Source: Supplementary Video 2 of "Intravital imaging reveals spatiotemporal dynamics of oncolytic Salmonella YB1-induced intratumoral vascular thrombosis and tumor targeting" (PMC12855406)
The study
The authors implant human MDA-MB-231 breast cancer cells (nuclear tdTomato) under a dorsal skin-fold window chamber in nude mice, inject YB1 into the bloodstream, and film the bacteria, tumour and blood vessels in the living animal. YB1 carries an essential gene under a hypoxia-inducible promoter.

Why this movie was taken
It is one of several examples of tumour-associated vessels with what the authors call a "Shoulder Structure", meaning a rough, irregular lumen with endothelial protrusions. Single panel, green fluorescence channel, Nikon inverted microscope. EGFP labels YB1, so bacteria should appear as small green spots; the red tumour channel is not shown. The dark branching channels on the green background are presumably the vessels; the paper does not explain this contrast. The text cites the movie under the first 30 min after intravenous injection of 5×10^7 cfu, but its exact start, frame interval and scale are not given. Many frames are duplicates. The red corner text is not a clock.

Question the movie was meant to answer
How do the bacteria and the tumour vessel behave over time in a region with this vessel shape?

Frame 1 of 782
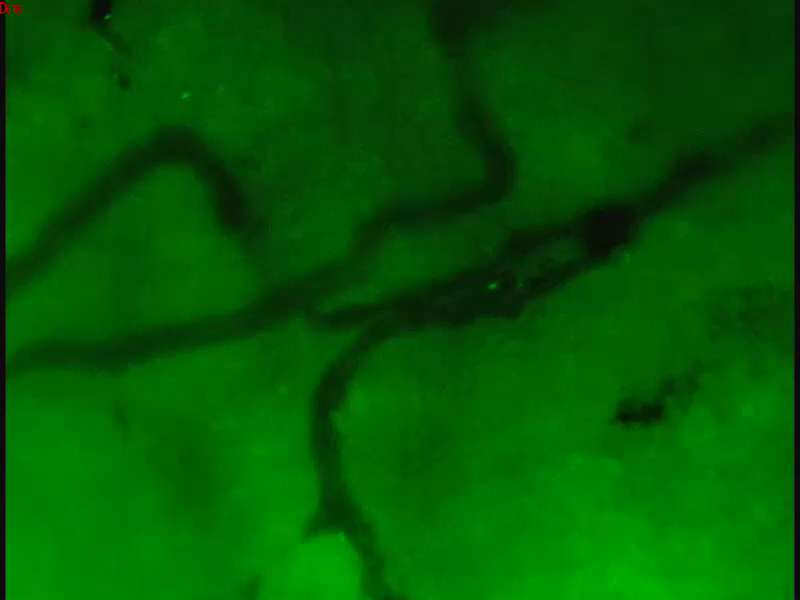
A human breast tumour in a living mouse is being fed by a network of host vessels, and YB1 has probably just entered that circulation. The vessels appear as dark channels, most likely because haemoglobin in flowing red cells absorbs light and blood lacks the diffuse fluorescence of the surrounding tissue. In other tumours, excess angiogenic signalling builds tortuous, leaky vessels with uneven calibre and sluggish flow, leaving poorly oxygenated regions. YB1 exploits these: its essential gene is expressed only under hypoxia, so oxygenated tissue should not sustain its growth. That selection probably takes hours, so this movie tests the earlier step, whether bacteria arrive, lodge and stay.

The network already looks abnormal. Vessels bend sharply, and the central one widens into a ragged segment, splits around tissue and rejoins at a dark swelling, while a branch curves away and forks. The uneven wall fits the "Shoulder Structure", although endothelium itself is unlabelled. A few EGFP spots, probably YB1 singly or in small clumps, lie within or over the ragged segment, with others near the vessel fragment at the upper left edge. One frame cannot show whether they are adherent, drifting or already outside the lumen, or whether blood is flowing.

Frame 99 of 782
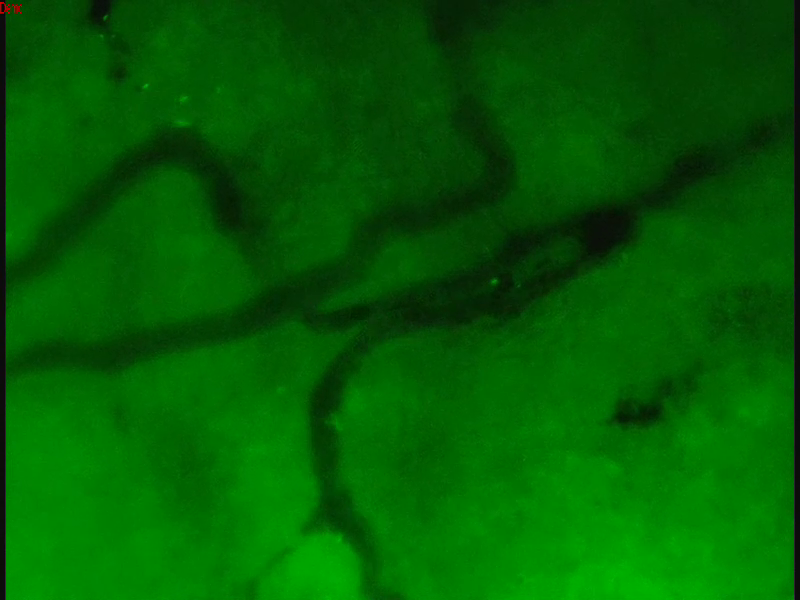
At least some YB1 are held in place rather than carried through. The bright EGFP spot in the ragged segment and its fainter neighbour keep their positions beside the same dark gap throughout, which passing bacteria would not do. They are probably stuck to endothelium or to a small clot, or caught where flow is slow. Bacteria already outside the lumen would look the same, so this is retention, not proof of adhesion.

Most YB1 near the upper-left vessel fragment are held too: one spot at the fragment and two between it and the arched vessel stay all along. Another creeps along the fragment, away from the arch, and slows as it goes. Only at the end do new spots arrive near the arch within a few frames, forming a loose trail with the held ones. This suggests YB1 moving through, and catching in, a fine capillary too thin to show as a dark channel. Leakage into tissue is less likely, given the linear arrangement and sudden arrivals.

The vessels keep their course and overall calibre. Small changes in darkness where the curved branch meets the ragged segment fluctuate, so they do not establish constriction or changed perfusion.

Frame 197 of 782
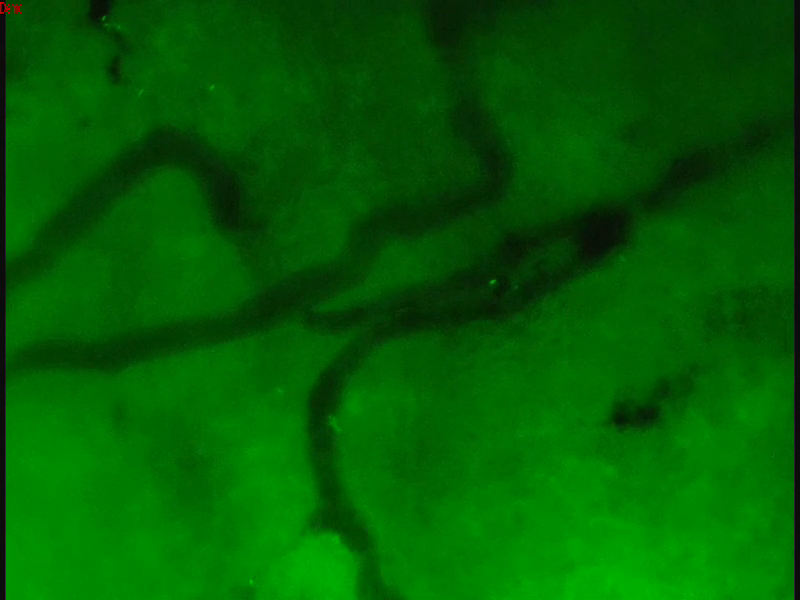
YB1 now shows two behaviours: some bacteria stay put while others pause briefly and leave. The spot in the ragged segment still holds its place, and so does an irregular EGFP patch on the wall of the curved branch, which could be a small cluster of bacteria or tissue autofluorescence. By contrast, a spot appears on the inner side of the sharp bend in the upper vessel, stays for about 30 frames, then is gone, as expected of a bacterium that rests near the wall before flow carries it off, although a shift out of focus could look the same.

The trail beside the arched vessel has thinned to two bacteria. One of them lodged at the end of the last interval and has not moved since, so the probable capillary both passes and traps YB1. Several others now sit close together at the fragment.

At the fork, the thin side limb fades, returns and fades again, with spots along its course when it is pale. Red cells probably enter it intermittently, leaving plasma-filled stretches where EGFP is easier to see. A pale gap has also opened between the dark swelling and the vessel beyond it, which were joined by a dark lumen at the start. Fewer red cells now fill that narrow connection, perhaps because it has narrowed. The other vessels keep their form.

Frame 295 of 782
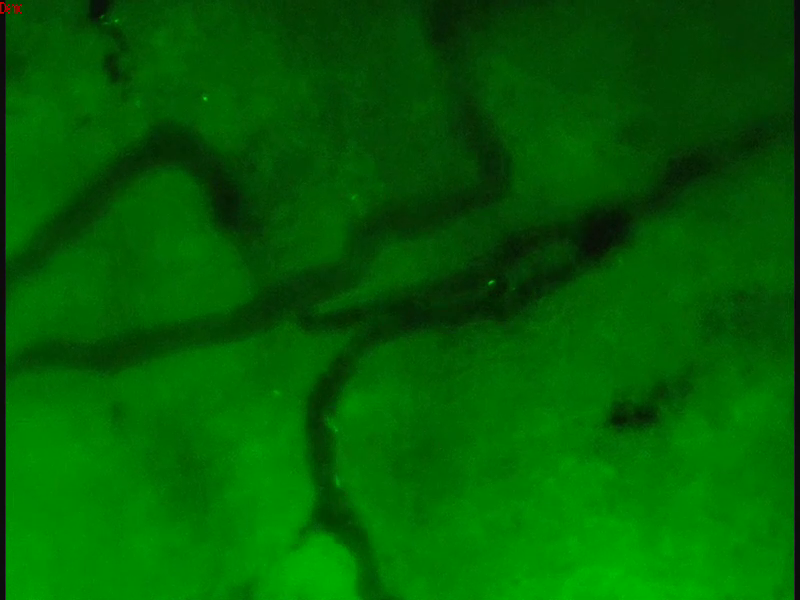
YB1 is passing through this network in the blood, and only a few bacteria stop. Along the curved branch, nearly every EGFP spot is seen in one image and is gone or far away in the next, including an elongated one just above the fork. That is what bacteria carried in fast flow should look like, rather than cells settling on the wall. Along the lower edge of the ragged segment a few spots do pause, for roughly 10 to 25 frames, before leaving. Flow probably pushes some bacteria toward the margin, where slower plasma lets them linger.

The spot in the ragged segment and the patch on the curved branch remain, so retention is still confined to a few sites, with no visible build-up.

A third behaviour appears between the upper-left fragment and the arched vessel: one spot creeps a short way toward the arch and the fragment, well beyond the slight tissue shift. Faint dark streaks, probably single red cells, pass from its neighbourhood toward the fragment. That suggests a bacterium inching along a narrow capillary or its mouth or, more speculatively, carried by a crawling phagocyte. The larger vessels keep their form.

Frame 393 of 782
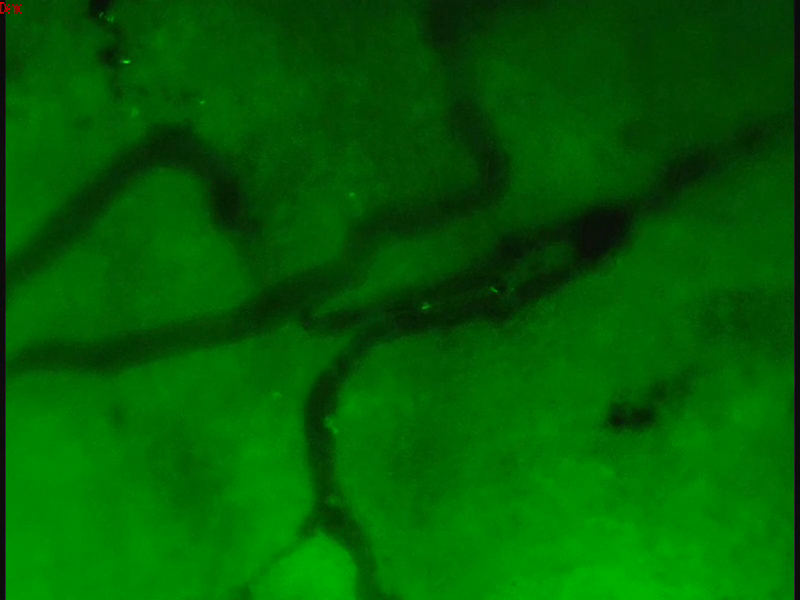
Red cells now seem to be running through the fine capillary inferred earlier. Dark streaks enter one after another near the arch, move along the spot trail toward the upper-left fragment and slow as they reach it, as expected of single-file red cells joining a slower, packed column. A bright bacterium has made the same journey: it crosses the trail quickly, then slows beside the fragment. Sharing both route and slowing with the red cells makes it very likely that this YB1 is intravascular and carried by flow. The bacterium that crept earlier has nearly stopped at the arch end of the trail.

In the ragged segment, the held YB1 stays near its site but its long axis now tilts the other way, perhaps because it is tethered and swings in flow, though replacement by another bacterium is possible. A second bacterium has arrived in this segment closer to the curved branch, slid back slightly toward that branch, and settled, a possible new retention.

The elongated spot above the fork is gone and others flash by at the fork, each in a single image, so they are probably in transit. The thin side limb has darkened again, fitting intermittent red-cell entry.

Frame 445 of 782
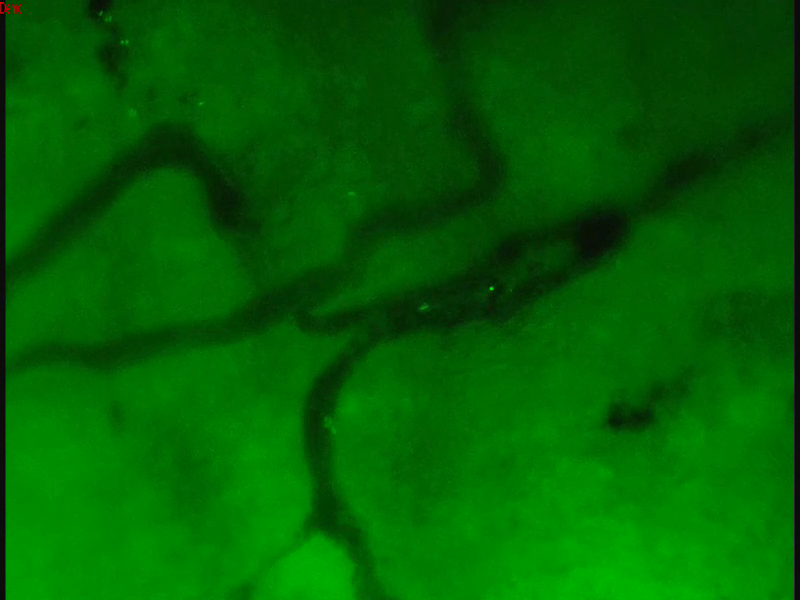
YB1 retention in the ragged segment now involves at least two sites. The newer bacterium, nearer the curved branch, holds its place throughout as a short streak. The longer-held one beside the dark gap is more mobile: another bacterium comes up to it along the segment, the two lie side by side, then only one dim spot is left, which brightens again as a compact point. It was probably turned, jostled or replaced, so occupancy of this site is steadier than the identity of the bacterium holding it.

Beside the upper-left fragment, the bacterium carried in earlier keeps moving along the fragment, away from the arch, and slows, ending as a closely spaced pair of dots. Red cells continue to stream the same way and slow in the same place, and the fragment's dark column is filling. Passive carriage into a nearly stagnant, red-cell-packed vessel therefore explains this creep more simply than a crawling phagocyte. The bacterium stalled near the arch barely shifts, so tissue drift is not the cause.

Spots at the fork and along the curved branch remain brief, while the branch's wall patch persists. The larger vessels keep their form.

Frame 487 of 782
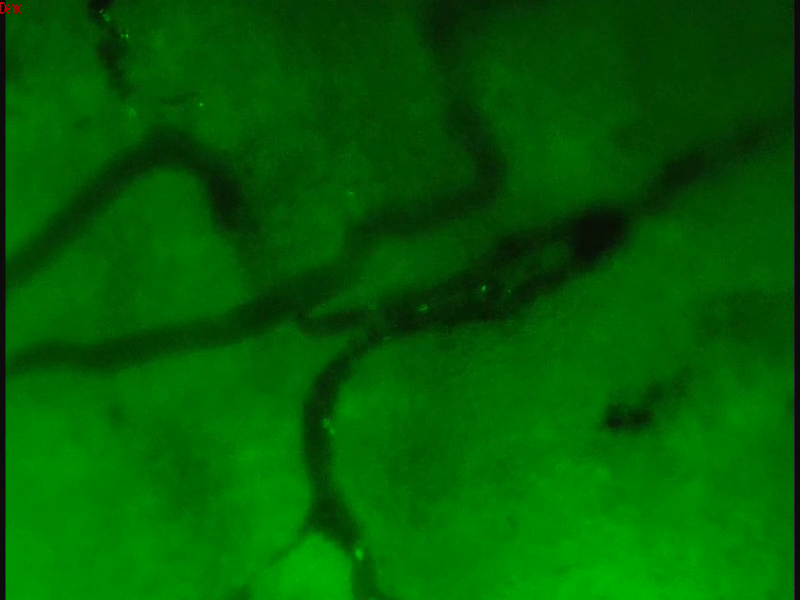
The longest-held YB1 has slipped along the ragged segment. It keeps its place beside the dark gap for the first half of this interval, then turns and shifts in small steps toward the curved branch, a total of roughly a third of that branch's width. The newer bacterium, nearer the branch, stays still, so tissue drift cannot explain it. Stop-then-creep motion suggests a weak attachment that gave way and caught again, a tethered cell pivoting, or rolling along endothelium, although replacement by another bacterium is possible. Retention here therefore need not mean firm adhesion.

Along the curved branch, most spots are again seen only once. A bright one now enters by the wider limb and advances toward the fork, about two branch widths between successive images, so it is travelling with the blood. This suggests that the wider limb feeds the curved branch. The wall patch persists unchanged.

Beside the upper-left fragment, the closely spaced pair has nearly stopped. Dark streaks keep running from the arch side to the fragment, as expected if red cells are still entering that column in single file. The larger vessels show no lasting change.

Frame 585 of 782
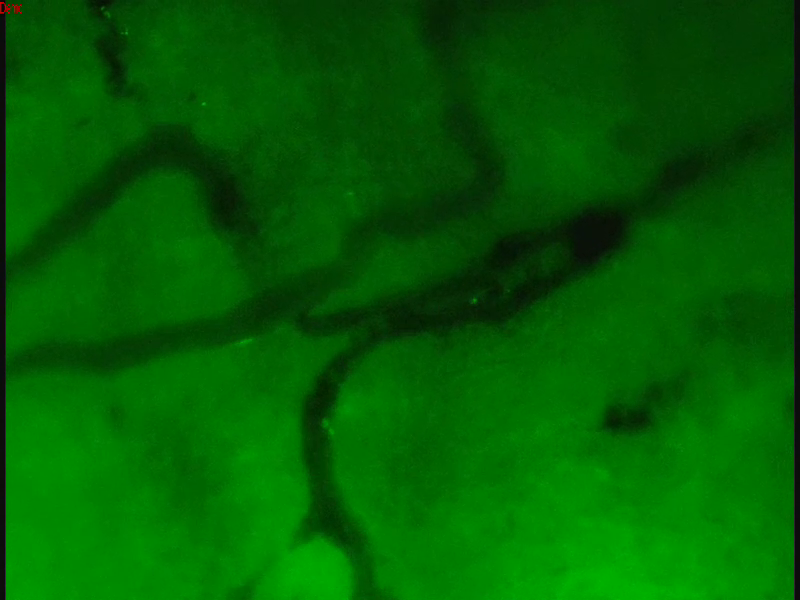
Blood is carrying a burst of YB1 through this vessel, and it disturbs the bacteria held there. One EGFP spot after another runs from the fork up the curved branch and into the ragged segment, at about one branch width per frame, so this is transit in flow rather than repeated wall contact. It also gives the direction of blood flow: fork to ragged segment to swelling.

As the burst arrives, extra spots line the ragged segment's lower edge and crowd the old site. The newer held bacterium then vanishes, and the long-held one gives way to a small scatter that fades. Later a single bacterium travels up the segment, stops at the old site, and slips back toward the curved branch, against the incoming flow. The curved branch's wall patch stays put, so tissue drift cannot explain this. A faint neighbour is still near its old place. The irregular lumen may favour stopping, perhaps through slow or recirculating flow, without securing adhesion.

A streak on the lower wall of the larger vessel leading away from the ragged segment is seen once, so it is probably passing. The bacterium near the arch persists. Late in the interval the ragged segment and curved branch become slightly darker, perhaps with more red cells in the lumen, while neighbouring vessels do not.

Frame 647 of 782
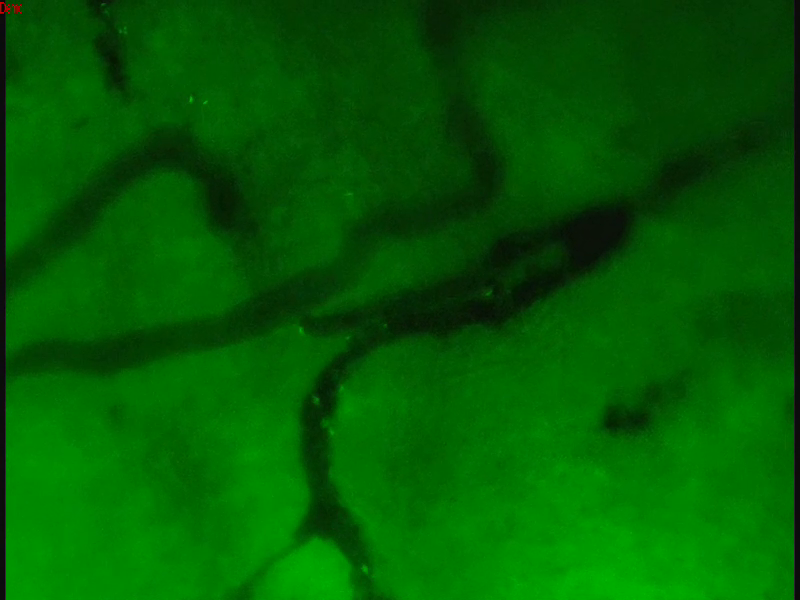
Blood flow in the curved branch is slowing. YB1 that earlier crossed it in a few images can now be followed step by step from the fork toward the ragged segment, at roughly a third of the former speed. A small group first gathers beside the top of the branch, near the tip of the ragged segment's narrow limb, then moves on into the segment. By the end, scattered spots along the branch and on the wider limb past the fork are mostly in transit, not growing colonies or repeated wall contacts.

The vessel shows the same change. The ragged segment darkens to about two-thirds of its earlier brightness and its flicker falls, the dark swelling begins to lengthen, and the curved branch darkens less, while the larger vessels nearby do not change. Red cells are probably packing from the swelling back toward the branch, as expected if outflow beyond it is becoming obstructed; a fall in driving pressure could also slow the blood.

In the ragged segment, a bacterium that had slipped toward the branch dims and a spot reappears nearer the dark swelling, at the old site, so exchange or re-carriage by flow is likely. Beside the upper-left fragment, one spot ends next to the stalled bacterium. The thin side limb has darkened again.

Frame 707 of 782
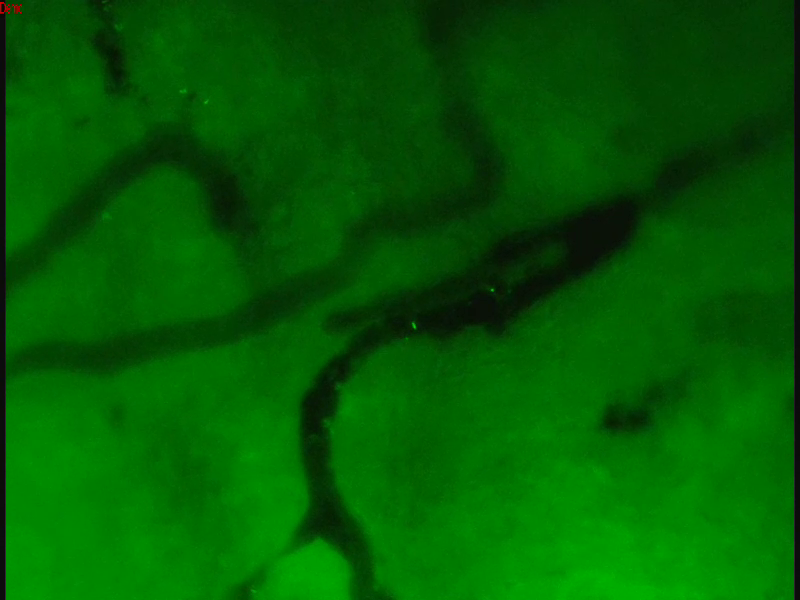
Blood in the curved branch and ragged segment is coming to a standstill. Every YB1 that can be followed moves from the fork toward the swelling, and all slow down together over the same interval: the most easily followed one falls from about a sixth of a branch width per frame to about a thirtieth. One climbs partway up the branch and dims; another, seen mostly as a close pair of dots, passes from the branch's upper part into the ragged segment and ends as a bright streak. Rolling or crawling cells would not be expected to decelerate in unison at separate places. The bacteria are probably suspended in blood that is stopping. The wall patch and the held bacterium in the ragged segment do not move, so tissue drift is not involved.

The lumen darkens in the same order as flow would back up: the swelling lengthens and the ragged segment is nearly black, then the curved branch and the fork darken. Red cells are probably packing behind an obstruction near or beyond the swelling. A clot, leukocytes or lost pressure could cause it; none is labelled. The larger vessels nearby keep their brightness.

The narrow limb's dark tip recedes steadily toward the ragged segment. Its red-cell column has probably withdrawn, leaving plasma or a collapsed end.

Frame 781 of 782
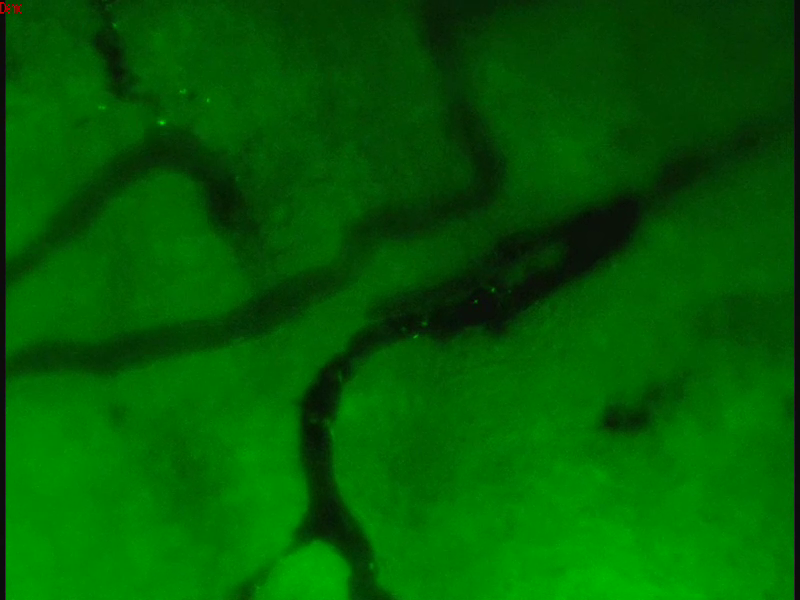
Flow in the curved branch and ragged segment has stopped or nearly so, and YB1 is stranded in the stalled blood. The streak at the mouth of the curved branch glides inward ever more slowly and halts, with the dimmer spots that followed it stopping just behind, while one farther along the segment stops near the bacterium by the dark gap. The late cluster therefore comes mainly from arrested traffic. It is a modest build-up, but neither adhesion nor colonization is shown; renewed flow could clear it.

The branch and fork keep darkening, the swelling has stopped lengthening, and the lumen's flicker falls far below its earlier level, as expected of packed, motionless red cells. The upper, arched and lower-left vessels still flicker as before, so the arrest is local. The narrow limb keeps losing its dark tip in one direction, by about three branch widths since the retreat began, which fits a column drawn away without refilling; plasma filling and collapse remain possible. Stasis should worsen local hypoxia, which YB1 needs for growth, but oxygen is not measured.

The capillary between the arch and the upper-left fragment still flows. Dark streaks and several newly arrived YB1 move along there late on, while two bacteria nearby stay put. A spot again shifts slowly on the wider limb past the fork.

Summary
Blood carries YB1 through an irregular host-vessel network in the tumour, and one vessel's flow then stops. Haemoglobin probably makes the lumens dark; the movie has no clock, so times are frame numbers. Until about 520 one site in the ragged segment stayed occupied by YB1, with small slips after 465; a second bacterium lodged there from about 359 to 520. Most others passed in the blood, from the fork up the curved branch toward the swelling, at about one branch width per frame (485–525). Both held spots were lost as this burst passed, and the first site was reoccupied from about 561.

Flow then failed. Speed fell to about a third by 621–633, to under a tenth of a branch width per frame by 685, and almost to zero after 721, with separate bacteria slowing together. The ragged segment darkened first (half-change near 630), then the branch and fork (near 675–690), while neighbouring vessels changed little. The narrow limb emptied from about 660. The cluster of YB1 at 781 is mostly stranded traffic. Hypoxia-dependent growth was not tested.

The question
Partly answered. YB1 mostly transits this vessel; a few bacteria lodge, slip, leave and are replaced (frames 1, 359, 487, 520, 561), and late accumulation follows loss of flow (655–781). The vessel is unstable: red cells pack from the swelling back to the fork and flow arrests. The movie does not show that the rough shape causes either event. Bacteria also lodge in a probable capillary, endothelium is unlabelled, and there is no matched normal vessel. It cannot separate adhesion from slow-flow trapping, establish exit into tissue, or give rates in real time. Other work found single Salmonella inside tumour vessels 30 min after injection, with some already outside (PMC2724709).

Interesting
First, the arrest. A pale gap opened between the swelling and the vessel beyond it by about 130–150, long before flow slowed, and the darkening later spread back from the swelling toward the fork. This fits obstruction near the outlet, though lost pressure or rerouting is possible. The arrest is fairly certain; its cause is not. Another shoulder-vessel movie of this paper (Supplementary Video 1) also shows a segment lose its dark column beside a dense dark mass, whereas lumens sampled in the normal-vessel movie (Video 4) stay steady for about three minutes. Intermittent flow and stasis also occur in rat mammary tumour venules without bacteria (PMC2033822). Labelled red cells, plasma dextran and a platelet antibody could distinguish packing, rerouting and clotting, and an injection without bacteria would test whether YB1 contributes.

Second, held bacteria in the ragged segment twice slipped toward the curved branch, against the incoming flow (465–487, 575–600). Pivoting on a tether, recirculation behind a wall bump or carriage by a leukocyte could explain it. The movement is moderately certain, the mechanism uncertain. Faster imaging with Ly6G and endothelial labels would help.

Third, red cells run in single file from the arch side to the upper-left fragment and slow there, and a bacterium did the same (347–490). Confidence is fairly high that this is a capillary feeding a packed, nearly stagnant vessel. Dextran angiography with an oxygen probe would show whether such trapping sites are poorly perfused and hypoxic.

